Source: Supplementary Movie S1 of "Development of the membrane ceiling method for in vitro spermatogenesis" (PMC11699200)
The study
The authors build a device for culturing pieces of mouse testis. Each piece is sandwiched between a microporous membrane above, which lets medium through, and an oxygen-permeable base below. The chamber is a 5 mm wide round hole in double-sided tape 85 µm thick. They test membranes, base materials and media, and image the tissue from below with inverted microscopes.

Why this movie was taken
It is the whole-tissue bright-field time lapse on the PMP (4-polymethyl-1-pentene polymer) base. The methods describe pieces from 7-day-old mice carrying Acr-GFP (acrosome) and H3.3-mCherry (nucleus of late spermatids and sperm), cultured at 34 °C in 5% CO2 in air with weekly medium changes; the legend does not give genotype or medium. No fluorescence is shown here. There is one panel, a tiled image from a BioStation CT, taken once per week for 14 weeks (14 frames). No clock or scale bar is printed.

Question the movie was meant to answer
Can one whole piece of testis tissue be followed over weeks in this device, and do its size, outline and internal appearance change?

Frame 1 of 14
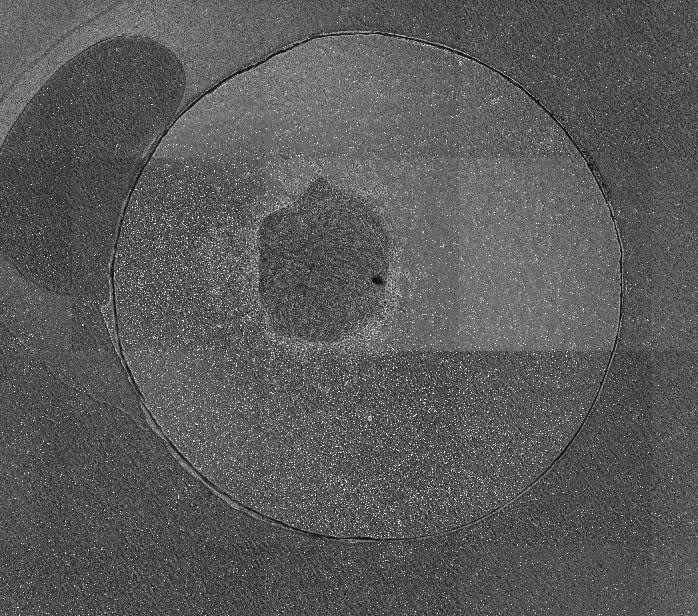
This is a fragment of immature mouse testis, a packed coil of seminiferous tubules with interstitial Leydig cells, vessels and connective tissue between them. If it follows the methods, the donor was 7 days old. At that age the tubules hold mainly spermatogonia and still-immature Sertoli cells, enclosed by contractile peritubular myoid cells. In vivo, Sertoli cells then mature, seal the blood-testis barrier and open a lumen while the first germ cells pass through meiosis, reaching sperm about five weeks after birth. The companion Acr-GFP movie shows the same piece, and its first frame has almost no signal, as expected before meiotic germ cells appear.

Cut off from its circulation, the piece depends on diffusion: nutrients and hormones through the membrane above, oxygen through the PMP below. The 85 µm gap keeps every cell close to a supply, and the movie asks whether the tissue keeps its form that way for 14 weeks.

At the start the explant is compact and sharply bounded, roughly 1.3 by 1.6 mm against the 5 mm chamber, with one pointed corner probably left by cutting or flattening. Fine, curving striations inside fit narrow, tightly packed tubules, though single tubules and lumens are not resolved. No dark, dying core is evident; the small opaque spot at one edge is probably loose debris, since it lies clear of the tissue in the companion image. The grainy rim may be shed cells or the membrane bending over the tissue.

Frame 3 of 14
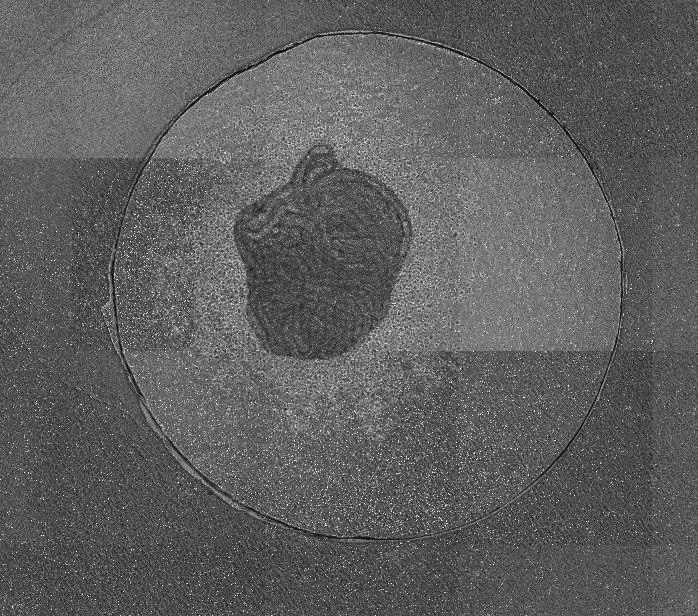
The tubules are growing and becoming traceable over these two weeks, so the piece has survived its transfer to diffusion-fed culture. It widens from about 1.3 by 1.6 mm to about 1.7 by 2.1 mm, with more of the gain in the first week. Dividing germ cells and still-immature Sertoli cells probably thicken and lengthen the tubules, as in the young testis in vivo, though flattening in the thin gap could also spread the tissue.

Individual tubules now show as curving bands, most clearly in the half nearer the pointed corner. Bright field cannot show lumens, meiosis or a blood-testis barrier here, but the companion Acr-GFP movie of this piece lights up tubules after one week and more strongly after two. That reporter starts in pachytene spermatocytes, around day 15 in vivo (PMC10079070), so the first germ cells seem to enter mid-meiosis nearly on schedule if the donor was 7 days old.

The pointed corner, which I attributed to cutting or flattening, contains a tubule that already bows outward as a hairpin loop after one week and stands about 0.3 mm proud after two, perhaps where the cut left little capsule to restrain it. The opaque spot is gone by the first week, as loose debris would be. The grainy zone spreads outward, perhaps as interstitial or peritubular cells migrate onto the base, although the membrane lifting over the tissue could look similar. No dark core has appeared.

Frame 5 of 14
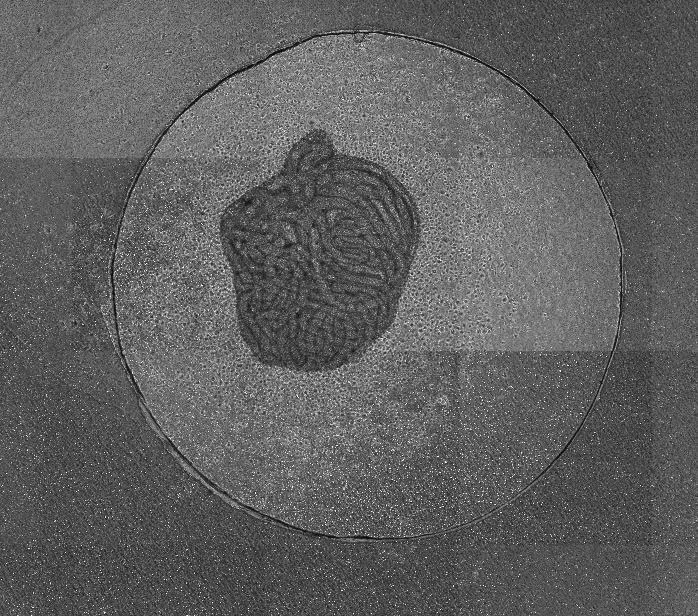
The tubules keep growing as one connected mass, and the gain is larger in the second of these two weeks. The explant spreads from about 1.7 by 2.1 mm to about 2.0 by 2.4 mm while its outline holds. The tubules now read as winding cords with paler middles and dark borders, in long parallel arcs on one side and tighter coils elsewhere. Dividing germ cells and enlarging Sertoli cells probably drive this. Sertoli fluid could be opening lumens, but the pale middles do not prove it, and sharper focus may contribute.

If the donor was 7 days old, the first sperm would be due about now in vivo; bright field cannot stage these germ cells. In the companion movie the Acr-GFP signal stops rising and dips slightly, so this growth is not simply more meiotic cells. In cultured tubules such swings have been attributed to meiotic cells dying and being cleared by Sertoli cells before new ones appear (PMC10079070).

The hairpin loop fills in and moves outward with the margin, but still stands only about 0.3 mm proud, and it loses most of its faint Acr-GFP. Small dark spots between tubules could be interstitial cell clusters or dying cells, but no dark core forms. The grainy zone grades outward without clear spread cells, which makes membrane lifting likelier than the migration I suggested.

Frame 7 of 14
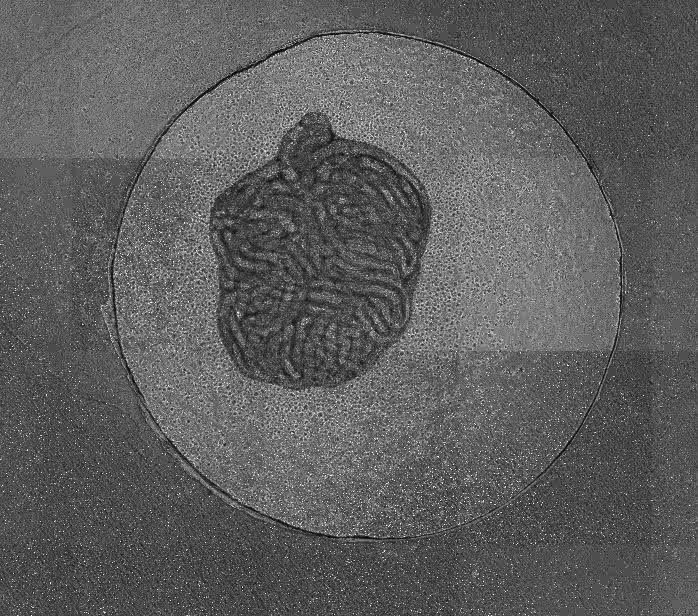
The tubules pass through a growth spurt and then slow. The explant reaches about 2.2 by 2.7 mm; in the first of these two weeks it adds about 0.7 mm² of area, the largest weekly gain so far, and in the second less than half that. In vivo, mouse Sertoli cells largely stop dividing by about the third week after birth, so later growth there comes mainly from accumulating germ cells, Sertoli cell enlargement and fluid. The same probably applies here: in the companion movie of this piece, Acr-GFP rises by roughly half over the spurt, consistent with more spermatocytes and spermatids. The later slowing could mean that this filling is nearing completion, or that the capsule, the thin gap or the nutrient supply now limits spreading.

The cords look broader and shift relative to one another: bends now pack side by side along one margin, and crossing bands suggest overlapping tubules. Pale centres are more conspicuous but patchy, so lumens may be opening in some stretches, though focus could contribute. The hairpin loop keeps its height of about 0.3 mm and carries almost no Acr-GFP, so it probably holds few meiotic germ cells, although a single layer of tubule would also look dim. No dark core has formed, which argues against gross central necrosis.

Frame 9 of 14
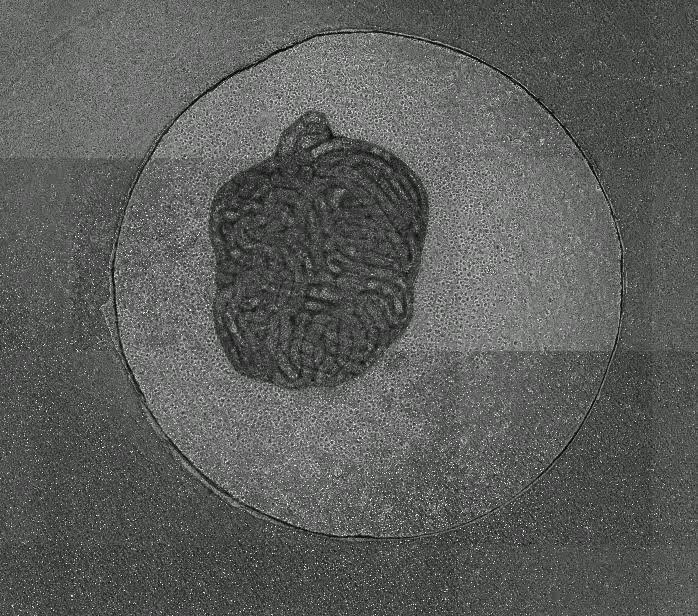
The explant has almost stopped expanding: it stays near 2.2 by 2.7 mm, gaining 3–4% in area in the first week and nothing in the second, so the slowing I noted has become a plateau. In the adult testis in vivo, germ cell production is balanced by apoptosis and by sperm release. A similar balance may hold here, or the capsule, gap or nutrient supply may limit size. A dwindling germ cell population looks unlikely, because Acr-GFP in the companion movie of this piece keeps rising modestly over the same two weeks.

The tubules still rearrange within that outline. The arcs along the shoulder beside the hairpin loop become more distinct, bends in the central region change course, and the opposite shoulder rounds out. Peritubular myoid contractions and local swelling or shrinkage could shift them. Pale stretches are now short and scattered, one of them about 0.3 mm long just below the center in both weeks, which fits uneven lumens or uneven germ cell content. Some cords on the side away from the arcs lose their sharp borders, possibly through focus or local tubule decline. The hairpin loop no longer lengthens, and no dark core appears.

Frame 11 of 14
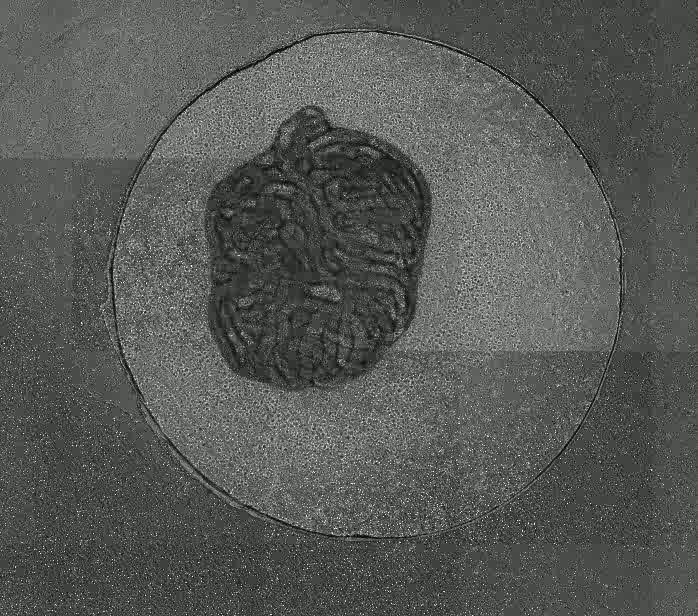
The tubules remain mobile and structurally intact while the explant as a whole holds almost steady. It gains about 3% in width and 2% in length, or 6% in area, mostly in the first week, so the plateau I noted is a near-balance and not a complete stop. Probably small gains from germ cells or fluid are offset by cell loss, but flattening could produce as little. Acr-GFP in the companion movie of this piece holds its level, so cells at or past mid-meiosis persist.

Inside, tubules running from the base of the hairpin loop toward the center become easier to trace, and neighbouring bends change shape, probably through myoid contraction and uneven filling. The pale stretch just below the center, already there in earlier weeks, is now at its broadest and most conspicuous, about 0.3 mm long and 120 µm wide. Sertoli fluid may be collecting there, since cut tubules lack normal drainage through the rete testis, though germ cell loss or focus could also make it pale. The square dark patches are compression, not dying tissue. Continuous tubule borders and a smooth outline argue against wholesale breakdown; Acr-GFP adds that germ cells still differentiate or persist, but not that sperm form.

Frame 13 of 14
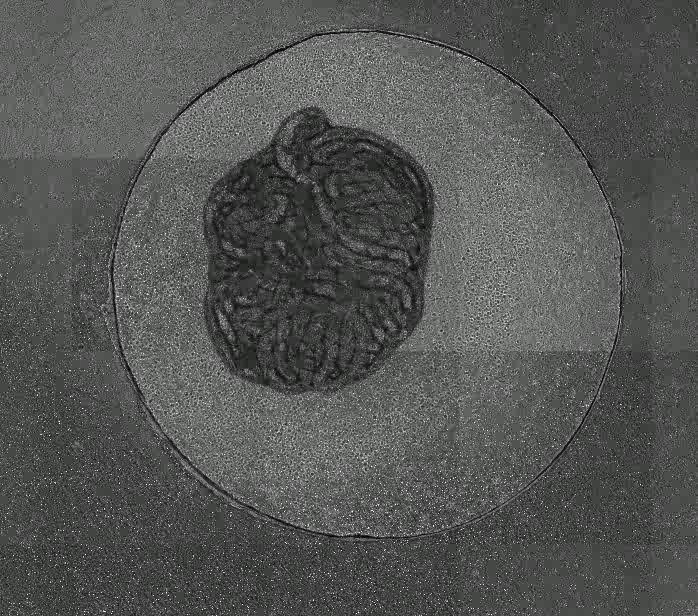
The tubules still shift and refill within a nearly constant mass: the explant gains no more than about 3% in width and about 1% in length, so the near-balance between cell gain and loss probably persists. Acr-GFP in the companion movie of this piece rises by about a third in these two weeks, with several very bright tubules, so germ cells at or past mid-meiosis are still accumulating in places while overall size hardly changes.

The broad pale stretch below the center fades and narrows within a week, and only a smaller pale patch is left there. It had lasted several weeks, so this was a slow feature that lost contrast: its fluid may have moved along the tubule, germ cells may have refilled it, or it may have moved out of focus, and heavy compression hides detail in the first of these weeks. Meanwhile a pale tubule becomes traceable from the hairpin loop's outer limb down toward the arcs on the opposite side, and a narrow pale stretch along the far margin persists. These could be lumens holding Sertoli fluid, or stretches with fewer germ cells.

Bends at the end away from the loop now fan out as distinct parallel cords, so the border loss I noted there was probably focus more than decline. Intact borders support surviving tubule walls; Acr-GFP supports surviving germ cells, but neither proves continuing sperm production.

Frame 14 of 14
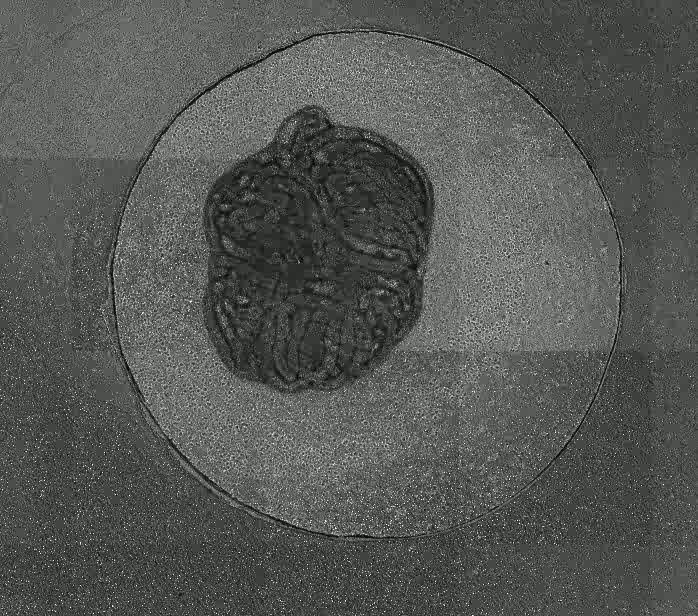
The tubules still rearrange in this last week while the explant holds its size, so the plateau persists. The pale tubule running from the hairpin loop toward the arcs loses contrast only along the part nearer the loop; its far part, among the arcs, stays pale. Luminal fluid may have shifted, perhaps pushed by myoid contraction, or that part of the tubule may have moved out of focus or been overlain; weekly images cannot tell. The loop's limbs read as a neat double-bordered bend, and cords at the opposite end run straighter and longer, while those on one flank coil tightly.

The center looks darker with fewer resolvable borders. Compression and overlapping tubules probably contribute. Acr-GFP in the companion movie is about as strong there as in neighbouring tissue, which argues against a dead core, although layers above and below blend in that signal and local decline in one of them cannot be excluded.

Over the whole movie, one piece stays traceable, slightly more than triples in projected area, mostly in the first six weeks, and keeps its tubular architecture. With the companion Acr-GFP, that shows lasting tissue structure and germ cells at or past mid-meiosis; confirming sperm formation would need the sperm-nucleus reporter or histology of this piece.

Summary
A piece of immature mouse testis survives without blood flow because the thin gap keeps its cells close to medium above and oxygen below. Its seminiferous tubules, in which Sertoli cells support germ cells inside a contractile myoid wall, stay one connected mass for the 13 weeks between first and last frames. The explant grows from about 1.3 by 1.6 mm to 2.0 by 2.4 mm by four weeks and 2.2 by 2.7 mm by six (frames 1, 5 and 7), with its fastest week between frames 5 and 6. It barely grows to eight weeks (frame 9), then creeps to about 2.3 by 2.8 mm, slightly more than tripling its projected area. Germ cell division, Sertoli cell growth and fluid secretion probably drive the early gain, with some flattening; the plateau may reflect cell gain balanced by loss, or physical or nutrient limits. The companion Acr-GFP movie of this same piece shows signal in tubules from one week, a slight dip at three to four weeks, then a rise that continues after size levels off, so germ cells reach at least mid-meiosis and persist. Tubules become traceable by two weeks (frame 3) and keep rearranging to the end, including a hairpin loop that bulges from one corner.

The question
The movie answers clearly that one whole piece can be followed for weeks: the same explant and its hairpin loop are recognisable from frame 2 to frame 14, and the corner that became the loop is already present in frame 1. Size and outline clearly change, with growth mostly between frames 1 and 7 and slow creep from frames 7 to 14 (about 13% in area). Internal appearance is answered partly. Fine striations become winding cords (frames 1 to 5), and these later shift and change brightness (frames 8 to 14). Bright field does not show what those changes mean for lumens, meiosis or cell loss. Compression and overlap limit reading of the darker center in frame 14, where Acr-GFP argues against a dead core. This is one piece, without a comparison base.

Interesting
First, the explant's growth nearly stops around six weeks, yet Acr-GFP goes on rising, most clearly between frames 12 and 13. Size and germ cell differentiation are thus partly uncoupled: spreading may be capped by capsule, gap or nutrients while tubules change what they contain. The two time courses are clear, the cause unknown. Pieces cultured at different gap heights, with EdU and cleaved caspase-3 staining, would separate these.

Second, the pointed corner becomes a protruding hairpin loop by frame 2, stands about 0.3 mm proud by frame 3 and does not lengthen much afterwards. From about the third week it has almost no Acr-GFP. Tubules may push out where a cut capsule restrains them least, and this exposed stretch may lose its meiotic germ cells or never keep them. The protrusion is certain; the germ cell loss is a moderate guess, since one tubule layer also looks dimmer than several. Staining the loop for germ cell, Sertoli and myoid markers, and comparing deliberately notched capsules, would test it.

Third, pale stretches come and go slowly: one below the center lasts from frame 8, is broadest in frame 11 (about 120 µm wide) and fades a week later. Trapped Sertoli fluid may build up and drain, but focus shifts or local changes in germ cells are possible, so confidence is low. Hourly imaging at several depths, tracer dye injected into tubules and drugs that block contraction would test it.

